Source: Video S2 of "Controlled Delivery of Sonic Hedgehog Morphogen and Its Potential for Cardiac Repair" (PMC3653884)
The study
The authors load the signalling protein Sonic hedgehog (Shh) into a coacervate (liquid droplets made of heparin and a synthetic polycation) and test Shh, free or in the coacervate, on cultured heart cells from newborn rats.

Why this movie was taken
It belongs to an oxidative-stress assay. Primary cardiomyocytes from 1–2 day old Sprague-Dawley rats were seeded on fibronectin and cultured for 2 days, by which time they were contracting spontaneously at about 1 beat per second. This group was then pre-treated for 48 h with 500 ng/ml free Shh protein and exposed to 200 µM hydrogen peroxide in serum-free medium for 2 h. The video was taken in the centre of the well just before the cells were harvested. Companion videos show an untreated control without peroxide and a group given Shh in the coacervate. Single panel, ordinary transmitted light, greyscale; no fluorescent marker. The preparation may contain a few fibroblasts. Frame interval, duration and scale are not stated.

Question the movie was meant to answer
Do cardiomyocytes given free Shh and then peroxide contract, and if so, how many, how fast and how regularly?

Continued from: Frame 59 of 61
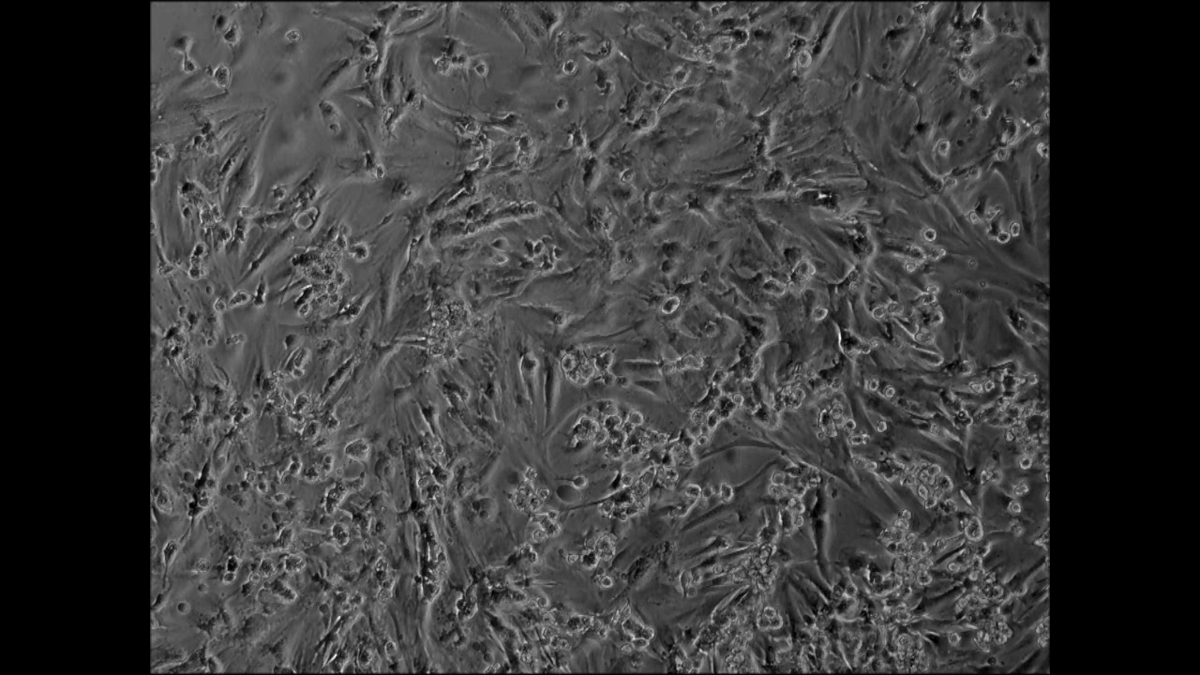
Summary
Newborn rat cardiomyocytes beat when spontaneous depolarisation admits calcium, the sarcoplasmic reticulum releases more, sarcomeres shorten, and SERCA restores relaxation. Gap junctions can spread the impulse between touching cells. Peroxide is known to disturb these steps, while free Shh, given beforehand, was meant to protect the cells.

The culture is mixed from the start: spread, elongated cells in contact, with many rounded, refractile cells and clusters. A crowded group of myocytes along one margin beats as a unit. It probably finishes a relaxation over frames 1 to 5, rests, contracts from about frame 23 with a peak near 26, relaxes by about 35, rests, and contracts again from about frame 53 with a peak near 56. The rise is faster than the fall, recoil is complete, and both beats have nearly the same size and direction. Elsewhere most spread cells keep their length, while scattered sites about one cell across quiver out of step with one another. No cell visibly rounds up, blebs or detaches, and the beating cells show no contracture.

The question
Yes, some cardiomyocytes contract after free Shh and peroxide, but few do so together. About eleven patches in one margin, clearly displaced over 1 to 2 per cent of the field, share the beat. In the untreated companion movie, by the same measure, 40 to 50 per cent of the field moves with each beat, and by a larger amount.

The rate is about one beat per 30 frames, against about 33 in the untreated movie. If the untreated cells beat about once per second, as the culture is described, this group does too. The visible beats are regular, but only two contractions and the probable end of an earlier one were recorded. The scattered sites are faster, about every 9 to 14 frames in the best defined, and uncoordinated, though passive wobble is not excluded there. One field may not represent the well, and without a pre-peroxide view or a peroxide group lacking Shh, neither the loss nor the surviving beat can be credited to peroxide or to Shh.

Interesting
First, recruitment is reduced while rate is nearly normal. The measurement is secure; the cause is a guess. Peroxide may have left a working pacemaker and coupling in one dense group while silencing or uncoupling the rest, or this field may simply hold fewer myocytes. Calcium imaging with pacing, plus troponin, vimentin and connexin43 staining, would separate these.

Second, a few patches lag behind the others by about one new image on both beats. This fits an impulse conducted along the group, but slower calcium removal or passive pulling could do the same. Faster filming with a voltage dye would decide.

Third, the scattered quivering may be independent twitching or calcium waves in uncoupled cells. Oxidised ryanodine receptors are known to promote calcium leak and waves (PMC6291498), and connexin43 blockade desynchronises newborn myocytes (PMC3338611). The coacervate companion also shows scattered quivering, without a comparable widespread shared beat in its field, whereas the untreated movie shows very little between beats. A calcium reporter, with blebbistatin to stop active contraction, would test whether these cells are working or wobbling.

